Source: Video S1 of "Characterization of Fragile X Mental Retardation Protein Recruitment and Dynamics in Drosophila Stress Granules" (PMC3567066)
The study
DFMRP is an RNA-binding protein. The authors work with cultured Drosophila Schneider cells and with fly ovaries, stress them with arsenite or heat, and ask what dFMRP does in stressed cells and which of its domains matter. Stress granules are cytoplasmic bodies of RNA and protein that can form when stress blocks the start of translation.

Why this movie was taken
It is the full-length protein, to be compared with similar movies of versions lacking one domain. Live Schneider cells were transfected with GFP-dFMRP; 48 h later 0.5 mM arsenite was added and imaging began immediately. Green is GFP-dFMRP, the only marker; no separate stress granule marker is shown. Single panel, confocal, 63X objective not confirmed for this movie. One frame every 3 min for about 90 min; the printed clock runs from 0 to 5221 s. There is no untreated control in the movie and no scale bar is visible in the frames seen.

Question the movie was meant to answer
Does the distribution of GFP-dFMRP within living cells change over time after arsenite is added, if so when, and do all cells behave alike?

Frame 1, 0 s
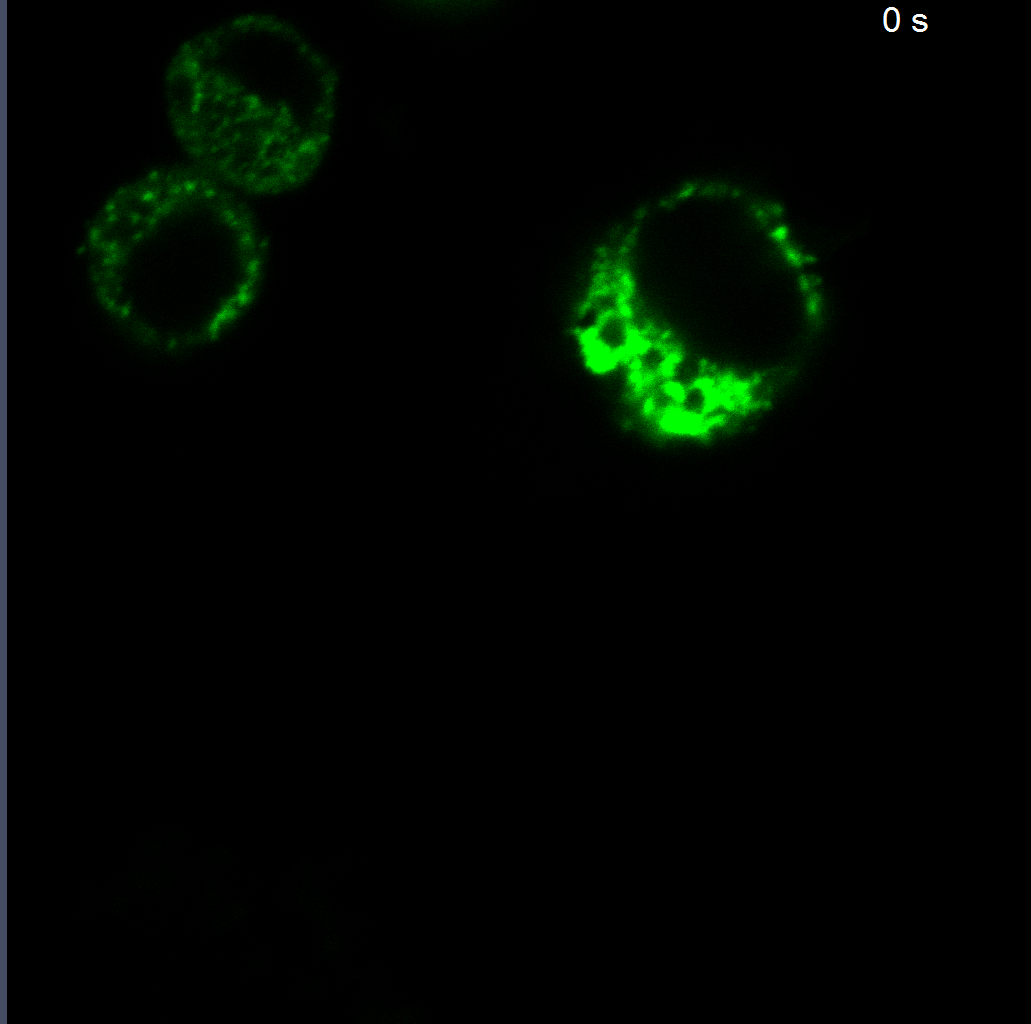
These Schneider cells carry GFP-dFMRP in the cytoplasm, where the protein binds mRNAs through its RNA-binding domains. In other work, FMRP proteins travel in mRNA-protein particles, associate with ribosomes and often restrain translation. Arsenite causes oxidative stress and, in many cells, blocks translation initiation. Ribosomes then run off their mRNAs, and the released mRNAs and their proteins can condense into stress granules. The experiment asks whether full-length dFMRP redistributes in this way.

At time zero, arsenite has probably had too little time to act, so this is close to the baseline. In all three cells, GFP-dFMRP surrounds a large compartment that it does not enter, probably the nucleus. The two touching cells express it weakly, as fine specks and a mesh throughout the cytoplasm. The third cell is much brighter, and its cytoplasm is thick on one side of the dark compartment, where dFMRP fills dense, lumpy masses around round spaces that are probably vacuoles or other organelles. Transient transfection probably explains the unequal expression.

The protein is therefore already uneven before any stress response could be expected, perhaps as ordinary mRNA-protein particles or, in the bright cell, overexpression clumps. Stress granules would have to appear as new, more compact foci, and saturation in the bright cell could hide early ones.

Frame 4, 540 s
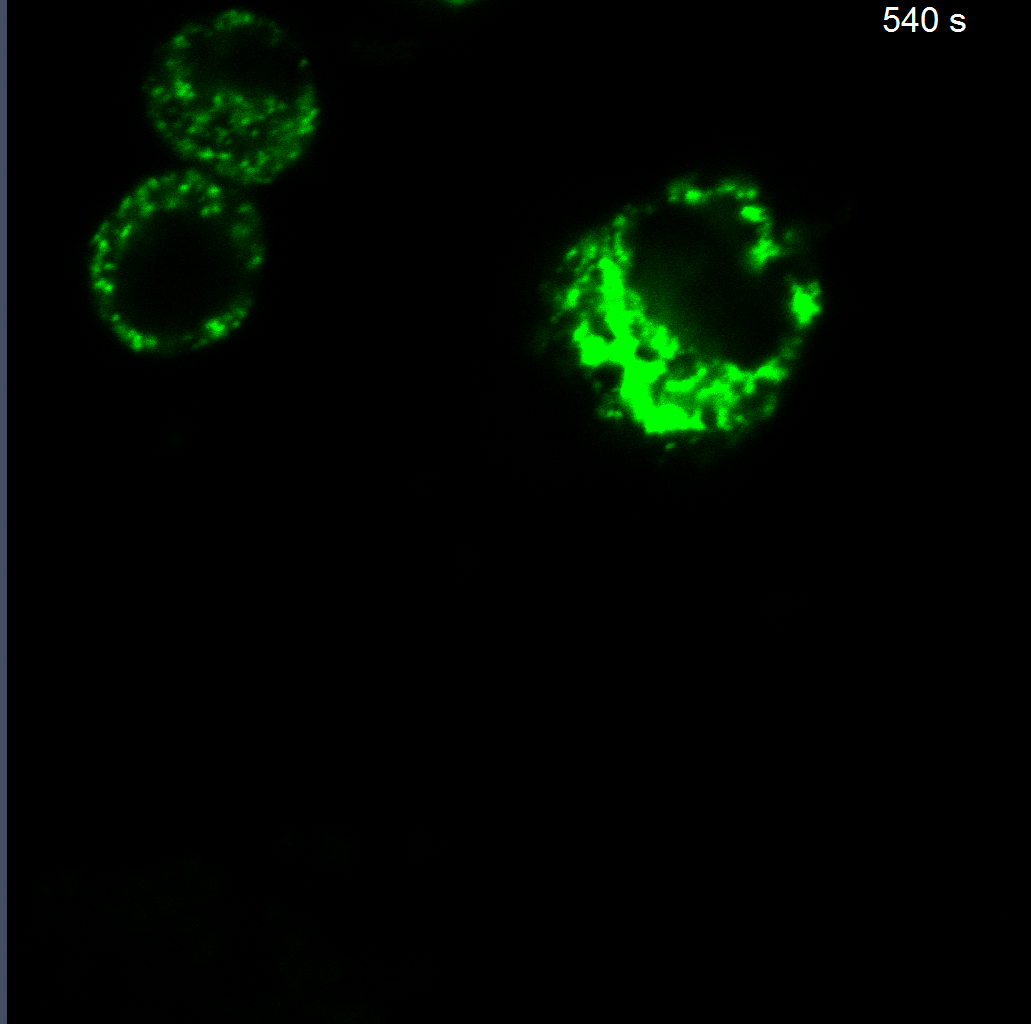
Full-length dFMRP is beginning to gather into coarser, more separate foci, an early change consistent with arsenite-driven condensation. In the two weakly expressing cells, the fine mesh is largely intact at 180 s, grainier by 360 s and studded with distinct puncta by 540 s, most clearly in the lower cell. Bright foci rise from about 2% to 18% of the cytoplasmic signal in the upper cell and from 8% to 27% in the lower, probably as ribosomes run off mRNAs and the freed mRNA-protein complexes stick together. The diffuse signal between foci has not yet clearly fallen, so the foci are not seen to drain it. A focus shift could sharpen specks too, so these are not yet proven stress granules.

The bright cell also reorganizes. Its thin cytoplasmic rim breaks at 360 s into a chain that bends inward and a separate clump, compact by 540 s. Faint dFMRP still lies outside the bent chain, so cytoplasm continues there and the cell surface is not clearly indented. The dark compartment loses nearly half its visible area and gains haze, which fits a section moving toward its edge better than nuclear entry. The large masses rearrange, but were present before.

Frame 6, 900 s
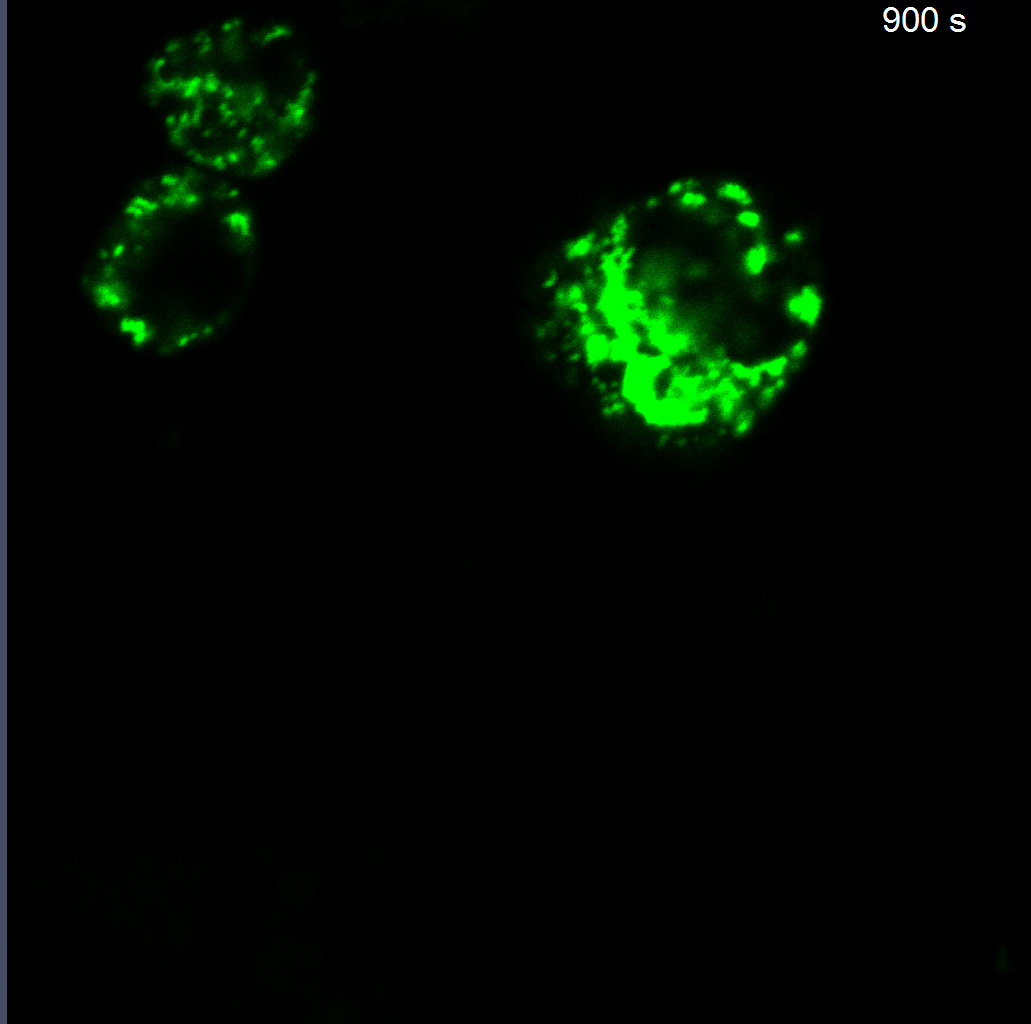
DFMRP is now coarsening from many small puncta into fewer, larger bodies, as expected if small mRNA-protein condensates meet and stick. The lower weak cell shows this best: its beads begin to join along one side by 720 s, and by 900 s a few bright clusters hold nearly half of its cytoplasmic signal, with dim gaps around much of the ring. Their lumpy outlines suggest puncta that have clustered without fully fusing, though merging could be missed at 3 min intervals. In mammalian cells, stress granules need microtubules to coalesce into large bodies (PMC3132543). The upper cell lags by a few minutes, with about a third of its signal in short chains and small foci that are still scattered.

In the bright cell, the rim resolves into compact, separate bodies that largely keep their places, so dFMRP there probably condenses locally. The dense mass persists, too saturated to judge. Faint patches over its dark compartment, and signal entering the upper cell's, suggest a shifting optical section, but coarsening in all three cells favours a stress response.

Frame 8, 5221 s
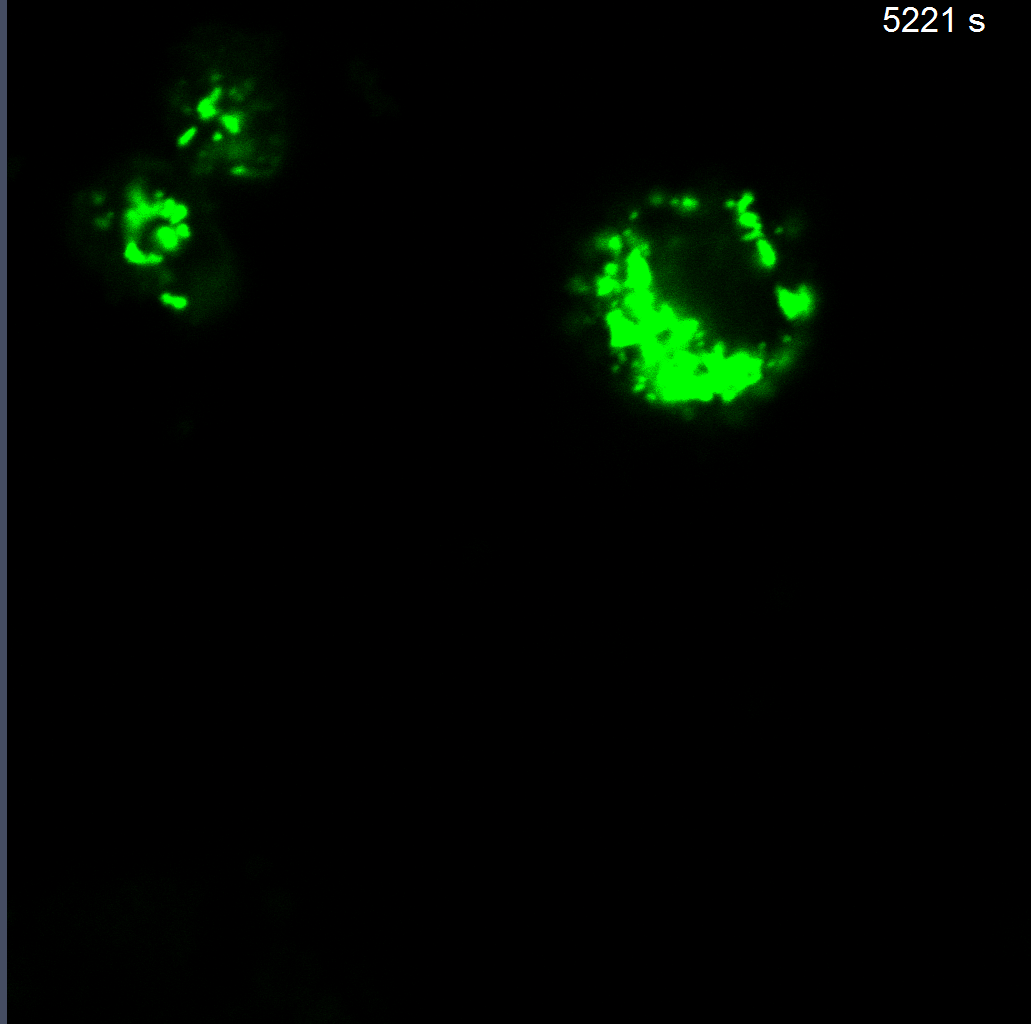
DFMRP goes on condensing at 1080 s: bright bodies hold about half of the lower cell's cytoplasmic signal and about two fifths of the upper cell's, which still carries some thirty separate dots. The lower cell's clusters persist, with one patch next to its neighbour broadening.

The next image carries the clock of 5221 s although 1260 s is due, so it shows a late state out of order and says nothing about the following three minutes. In it, both weak cells have a few large, compact bodies over faint cytoplasm, and the lower cell's form a ring, perhaps around an organelle. Lumpy, elongated shapes suggest sticky clusters more than smooth drops. The optical section has probably shifted, and the missing hour leaves merging and timing unresolved.

The bright cell's outline encloses about an eighth less area than at 0 s, although the section again crosses the dark compartment, which looks smaller. Real shrinkage or a different depth could explain this; cell death is less likely, since S2 cultures lose only about 20% of cells after 4 h at this dose (PMC9243631). Several rim bodies stay in similar places, perhaps anchored.

All three cells redistribute dFMRP, but unequally; without a granule marker or untreated control, arsenite-induced stress granules remain likely, not proven.

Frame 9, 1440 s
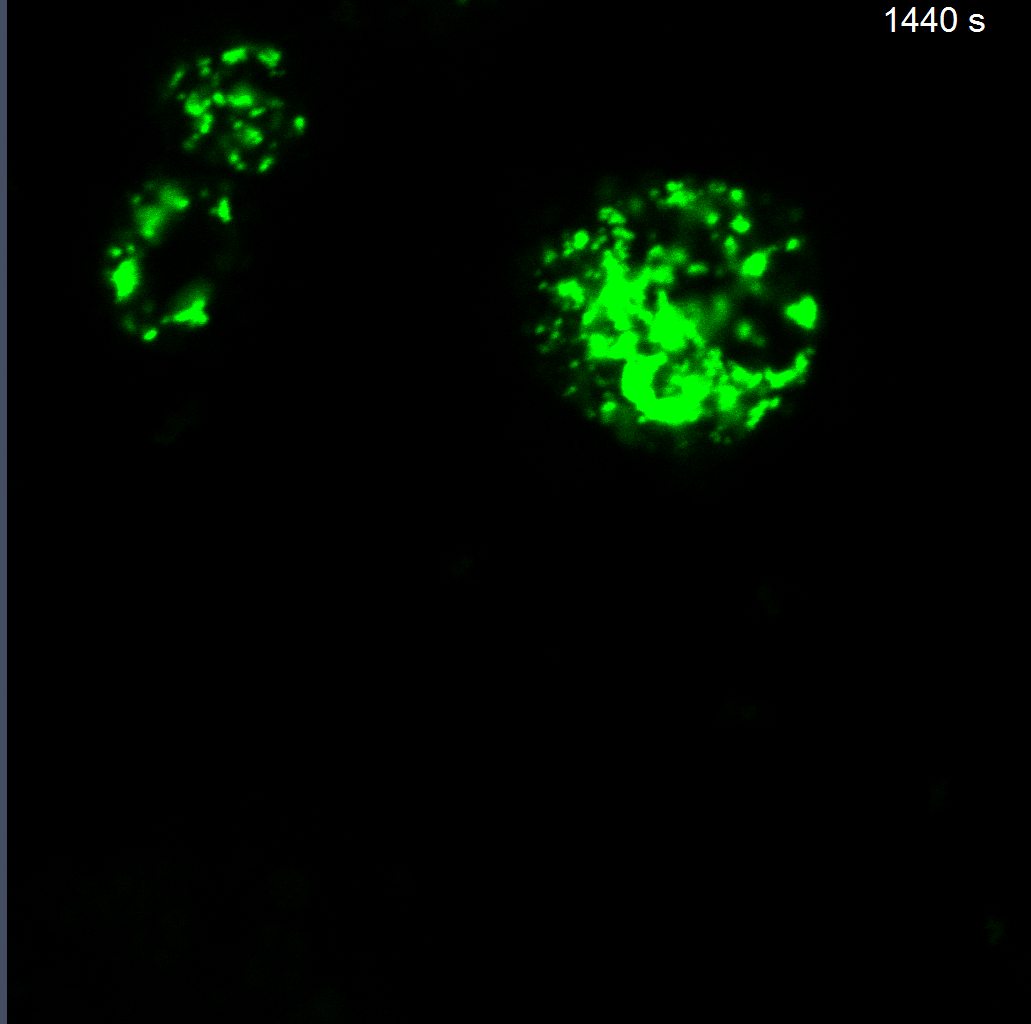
By the true 24 min point both weak cells have condensed about half or more of their visible dFMRP, in different patterns. The lower cell holds some 63% of its cytoplasmic signal in a few large bodies around its dark compartment, with little between them. Its touching neighbour holds about 55%, but spread over more than two dozen short puncta and clusters. Its diffuse signal is dimmer than at 900 s, which now supports existing dFMRP being drawn into foci. The neighbour therefore lags by minutes in how much it condenses, and differs more in how finely the bodies are divided. Unequal merging, perhaps through unequal transport, would explain this, but so could a different optical section.

In the bright cell, dFMRP bodies overlie much of the presumed nucleus and many small particles fill the periphery. Signal over the nucleus has risen step by step since the start, as a slow drift of the section toward the nuclear edge would produce. One large rim body keeps the place it has had since 540 s, which suggests anchoring or slow, gel-like behaviour.

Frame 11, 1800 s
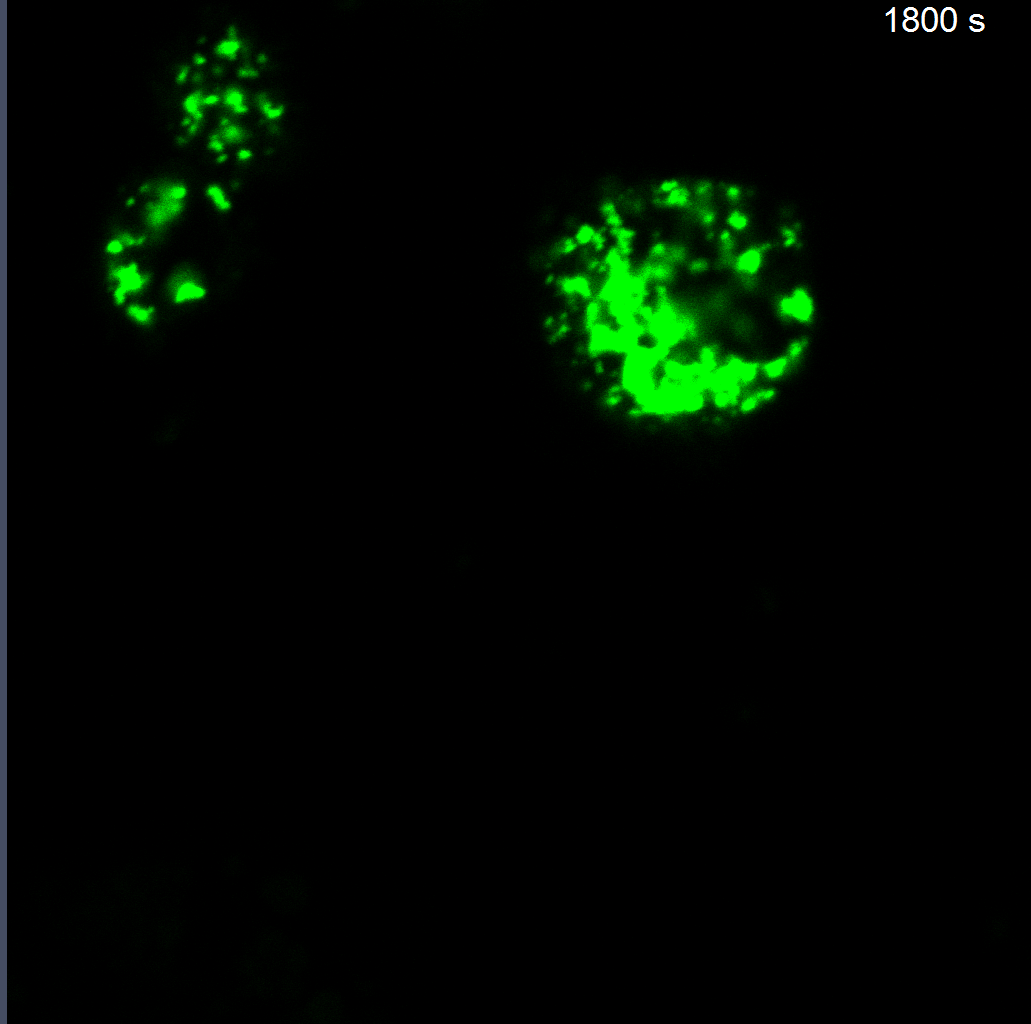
DFMRP condensation has largely slowed by 30 min: the cells mostly keep the bodies they had rather than building new ones. The share of signal in bright bodies peaks near 1620 s, at about 70% in the lower weak cell and 58% in the upper, and is slightly lower at 1800 s. In the lower cell, the same few large bodies still surround the dark compartment. One at its edge becomes more compact while its neighbours stay lumpy, as expected of clustered, slowly fusing particles. The upper cell still holds about twenty separate puncta, somewhat fewer than at 1440 s, although both cells were exposed to the same arsenite.

In the bright cell, the pattern barely changes until 1620 s. By 1800 s the bodies over the presumed nucleus have faded to haze, the hollow in the dense mass has filled and the lower edge has drawn in. Such a sudden, joint change is probably a shifted optical section more than new assembly. Two large bodies beside the dark compartment persist throughout, again suggesting anchored or gel-like assemblies.

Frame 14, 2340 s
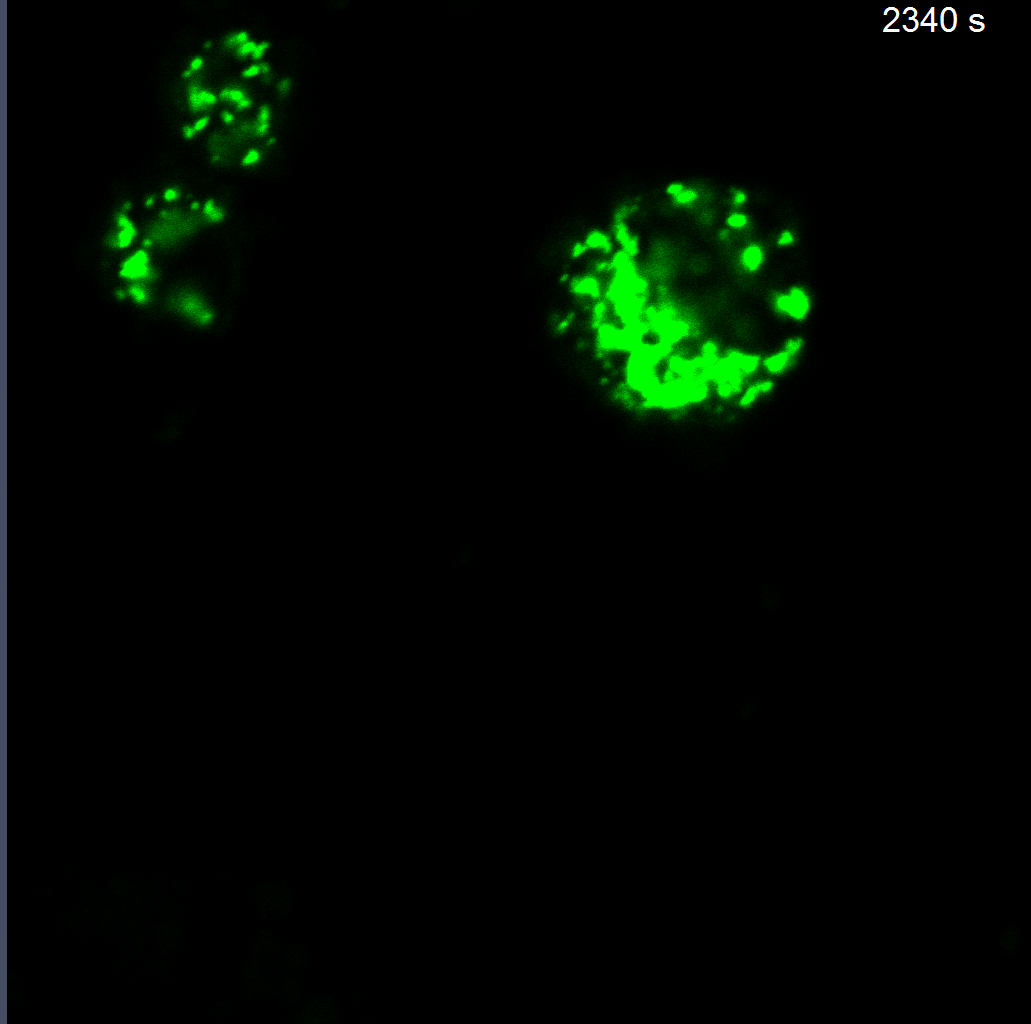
The cells show no net coarsening over these nine minutes; they hold the bodies already formed. The upper weak cell keeps about twenty bright puncta in every image, some of them elongated, around a darker interior. The share of signal in bright bodies does not exceed its earlier peak in either weak cell. This fits a condensation process that has nearly used up the readily available dFMRP, or one where merging is now too slow to see. The cells' positions and optical section also vary.

In the lower cell, two large neighbouring bodies come close together by 1980 s yet remain distinct at 2340 s, which suggests that contact alone does not produce rapid, liquid-like fusion. The body beside the dark compartment blurs and dims between 2160 and 2340 s, probably leaving focus rather than dissolving.

In the bright cell, small particles near the presumed nucleus disappear by 1980 s as the outline also contracts, completing the abrupt shift begun at 1800 s. Haze then slowly returns over the nucleus, so a change of depth explains their loss better than capture by larger bodies. The large rim bodies persist and one looks rounder.

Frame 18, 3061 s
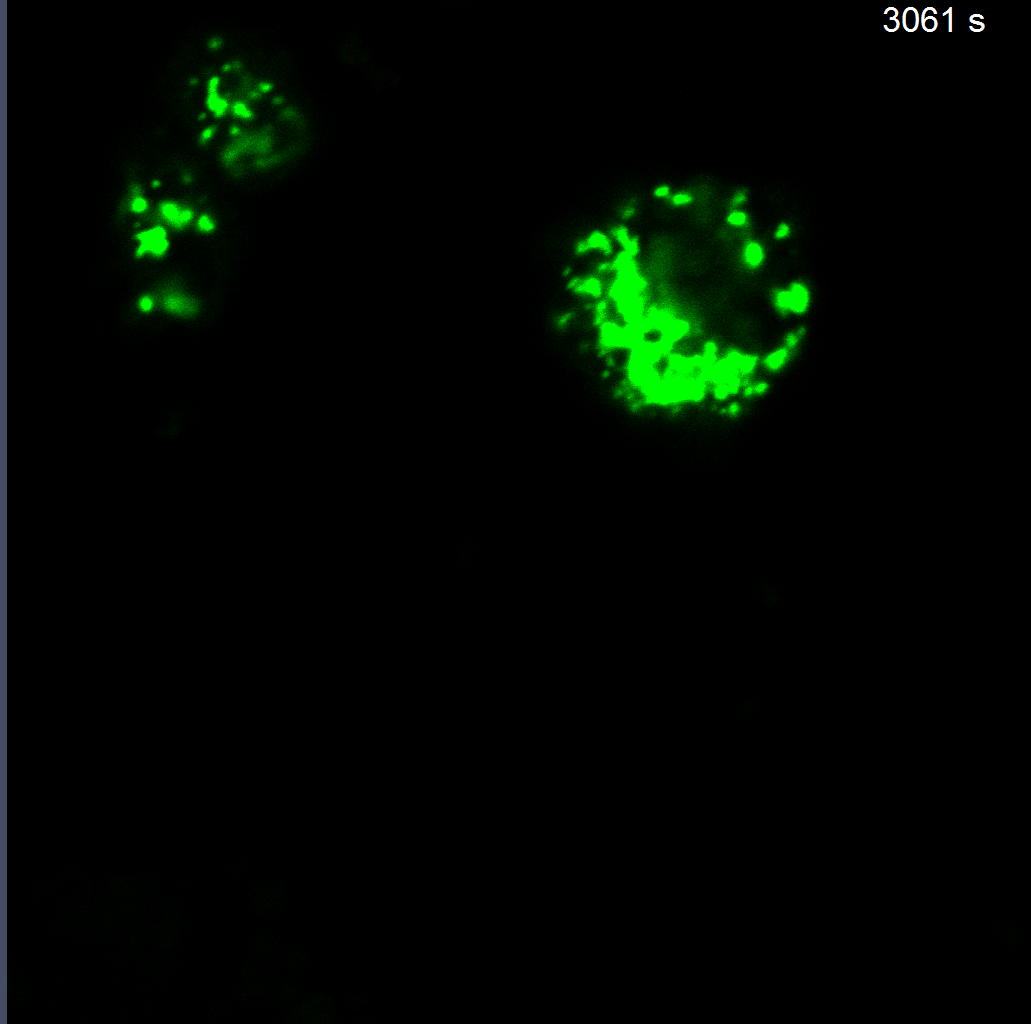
The cells now mostly maintain dFMRP bodies that have already formed, with no clear new wave of condensation. In the lower weak cell, the body beside the dark compartment sharpens by 2520 s, is bright at 2701 s, nearly vanishes at 2881 s and partly returns at 3061 s. Such rapid recovery fits movement through the optical section better than repeated dissolving and reassembly. A large neighbour remains lobed at 3061 s, so its particles probably cohere without relaxing into a liquid-like sphere.

The bright cell's particles over the presumed nucleus reappear at 2701 s and are gone at 2881 s, when all three cells change together, as a jump in focus would produce. With the nucleus clear again at 2881 s, the outline encloses about an eighth less area than at 0 s, so modest shrinkage is possible. Rim bodies nevertheless persist in place, consistent with anchoring or gel-like material.

The upper cell shows fewer bright puncta and a hooked cluster beside a second compact body at 3061 s, but many puncta were still visible at 2881 s. Its faint mesh could be uncondensed dFMRP or out-of-focus bodies, so further merging there is unproven.

